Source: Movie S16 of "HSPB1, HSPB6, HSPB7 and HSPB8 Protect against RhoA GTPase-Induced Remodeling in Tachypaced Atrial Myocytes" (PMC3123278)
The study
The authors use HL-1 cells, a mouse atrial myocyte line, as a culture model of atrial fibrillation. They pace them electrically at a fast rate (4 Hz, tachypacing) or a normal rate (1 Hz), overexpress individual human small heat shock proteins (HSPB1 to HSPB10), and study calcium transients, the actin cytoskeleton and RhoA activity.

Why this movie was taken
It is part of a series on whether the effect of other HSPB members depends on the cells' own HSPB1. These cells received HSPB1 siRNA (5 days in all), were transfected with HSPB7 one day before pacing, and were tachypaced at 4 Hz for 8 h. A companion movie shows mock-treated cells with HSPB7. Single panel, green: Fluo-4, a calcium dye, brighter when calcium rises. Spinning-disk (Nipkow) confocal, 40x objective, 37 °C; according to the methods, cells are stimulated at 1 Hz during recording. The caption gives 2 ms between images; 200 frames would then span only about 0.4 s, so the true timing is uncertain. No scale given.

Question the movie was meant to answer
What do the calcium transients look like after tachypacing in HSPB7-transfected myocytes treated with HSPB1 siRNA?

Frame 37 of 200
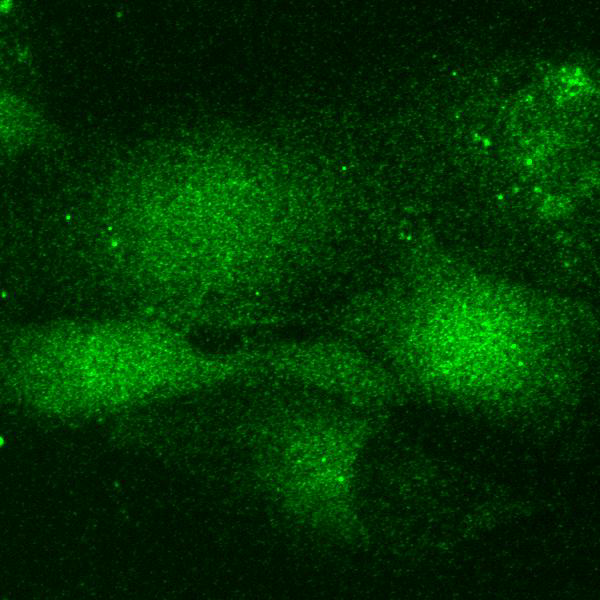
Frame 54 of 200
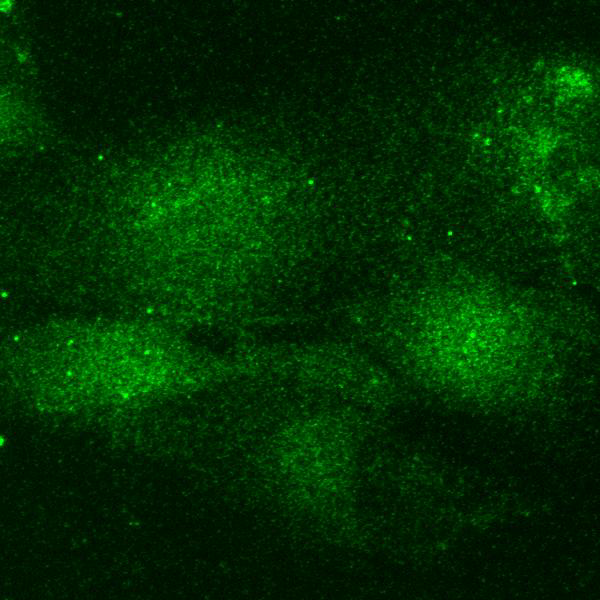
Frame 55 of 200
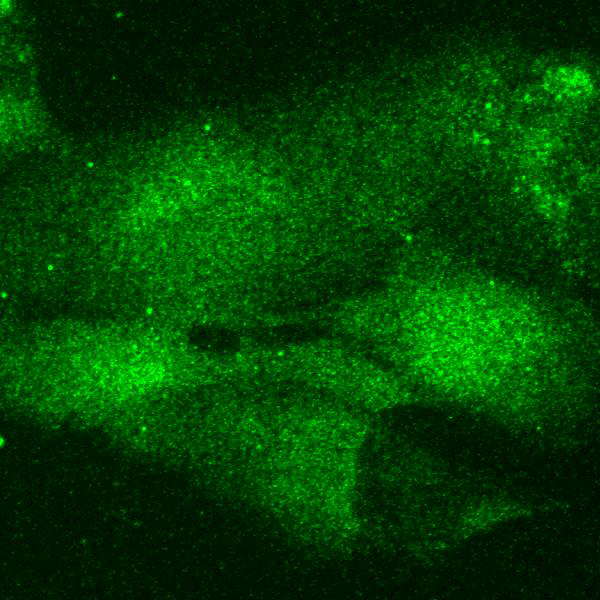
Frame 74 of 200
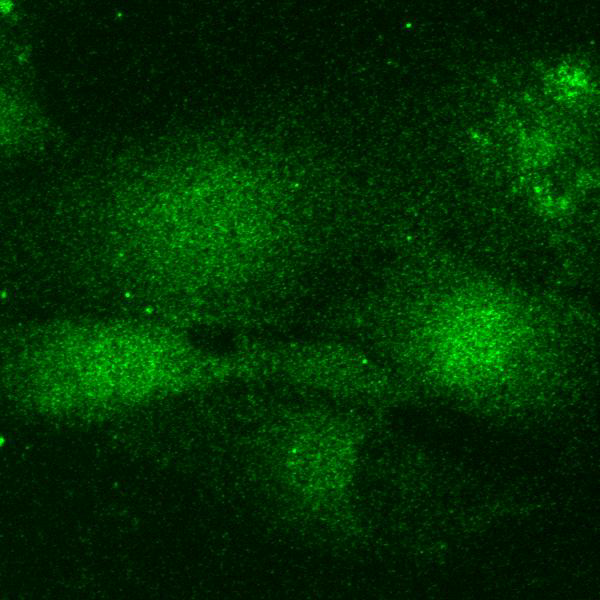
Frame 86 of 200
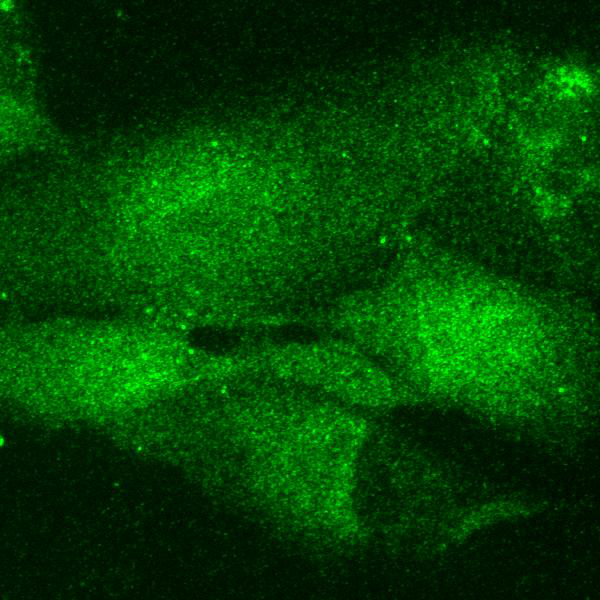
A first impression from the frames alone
Each cell's rounded centre fills with calcium late and empties late, at every beat. Seen: in the first image of an upstroke (25, 55, 115, 175) thin cytoplasm is well into its rise while the large cell's centre has made only about a quarter of its own. The two are level two to three images later. The right-hand neighbour's centre then stays bright while its margins fade (57 to 69, and again 177 to 188). At frame 175 that centre is dimmer than at frame 157 although its margins are brighter, which fixed cell thickness cannot produce. Known: nuclear calcium lags and outlasts cytosolic calcium in some paced ventricular myocytes. Inference: these centres are nuclei filled by diffusion through pores, so transcription-related calcium signals could be smoothed and prolonged relative to the cytosol. The background does not mention this compartment, and whole-cell amplitudes would mix the two. The zone's identity as nucleus is unproven, and display saturation in the right-hand cell could exaggerate its flat crest.

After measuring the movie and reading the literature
Nuclear calcium lags cell calcium each beat
In four measured heart-muscle cells an oval zone, very probably the nucleus, fills with calcium slightly later and empties more slowly than the cytoplasm around it at every beat, as is already known for other heart cells.

What cannot be tested comes first. There is no nuclear stain and no nucleus-targeted indicator, so calling these zones nuclei, and blaming pores, is inference.

Each beat floods these atrial cells with calcium. In four of four measured cells, over six of six beats, an oval zone is behind its surrounding ring early and above it later. After removing a global flicker, the large cell's zone has made about a third of its rise in the first image, its ring about half and thin cytoplasm about 0.7. Half-decay is 13-17 frames in the zones and 9-11 around them.

Because slow decay picked the zones, I tested spots on beats not used to find them. Eight of eight lag and eight of eight persist, and the median lag, a quarter of a frame, exceeds that of random spots (p=0.006), although only three of eight do so individually. With distance, rise steps up just outside the zone and then stays nearly flat in the large cell; the right and bottom cells show smaller steps. The left cell changes gradually, so an inward calcium wave may contribute there.

Other measurements limit the reader's wording. The zone is smaller than the bright centre. The far edges of the right and left cells rise no earlier than their centres, and at frame 175 the right cell's far edge is dimmer than at 157, though cytoplasm beside the zone is brighter.

Thickness does not explain the large cell: two equally bright places differ in early rise, 0.76 against 0.34. Saturation would make a rise look early. A low-pass copy of the ring beats a static curve in eight of eight spots, against a third of random spots. Axial motion was not measurable, and the bottom cell shifts about two pixels.

The rise lag repeats in three of five movies: S1, the 1 Hz control (10/10 spots), S14 (7/7) and S15 (10/11). S9 has the slow decay (4/4) but not the lag (2/4). S2 is too weak. Treatment is therefore not required; whether it alters the lag's size is untested.

The paper's text has no word on nuclei or kinetics; Figures 1, 3, 6 and S1 plot whole-myocyte amplitude. The nearest paper opened, on paced neonatal mouse ventricular cells, reports slower nuclear rise and decay. Rat ventricular and atrial papers and reviews agree. Only the cell line is left as new. A sound observation, very probably read correctly, and already known.

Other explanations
1. Fixed thickness or out-of-focus light alone: about 2%. For: decay half-time correlates with resting brightness, r=0.67, and rise inversely, r=-0.53. Against: equally bright places in the large cell differ in rise; normalised shapes differ. Mixing of out-of-focus cytosol surely dilutes the difference.
2. Dye or display saturation: about 2%. For: flattest crest in the brightest cell, clipping up to 6.4% in its zone. Against: at most 0.5% clipped in the large cell's zone; saturation makes a rise look early; static cubic loses in 4/4 cells.
3. Flicker: excluded; same phase everywhere and beats sample different phases.
4. Contraction or focus shift: about 3%. Lateral shift 0-0.4 px in 3/4 cells, about 2 px in the bottom cell. Axial motion could not be measured.
5. Centripetal calcium wave in atrial cells without T-tubules: about 8% as sole cause. For: the left cell's gradual gradient. Against: in the large cell rise is flat outside the zone and steps down at it; the right cell is nearly flat beyond it; bright perinuclear cap leads.
6. HSPB7, HSPB1 siRNA or tachypacing as a required cause: about 2%; 10/10 spots lag in the 1 Hz control. A change in size of the lag was not tested.
7. Fluo-4 behaviour in nucleoplasm: can exaggerate slow decay but not time to peak (PMC6373492).

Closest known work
Nearest: PMC4405540 (opened), neonatal mouse ventricular myocytes, Fluo-4, electrical stimulation: nuclear time to peak and half-decline both slower. Same phenomenon; it has line scans and a nucleus-targeted indicator.
PMC6373492 (opened): adult rat ventricle, Fluo-4, 1 Hz; delayed, slower nuclear transient, mainly pore diffusion.
PMC10705675 (opened): states each cytoplasmic transient causes a delayed nuclear one; shows nuclear transients in adult rat atrial myocytes, about 1.4 vs 3.2 in cytosol.
PMC10046765 (review, opened): delayed upstroke and prolonged decay as general; describes Qi et al. 2021 (not opened) on nuclear calcium in atrial cells of AF dogs and in vitro tachypacing.
PMC3944219 (review, opened): pores as diffusion filter, longer delay in atrial cells.
Left as new: only the cell line. My searches found no HL-1 report of it, which does not prove there is none.

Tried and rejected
Whole bright centre as the compartment (too large). Treatment as required cause (present in control). Duplicate frames, flicker, clipping, lateral motion. First deflicker fitted S1 and S15 badly (residuals 0.93, 0.32) and was redone (0.006-0.008). S2 spots are noise-like (late excess 0.03), not counted. Single-spot lag as proof: rejected, since only 3/8 (main), 4/10 (S1), 3/7 (S14), 1/11 (S15) and 0/4 (S9) exceed the random 95th percentile.

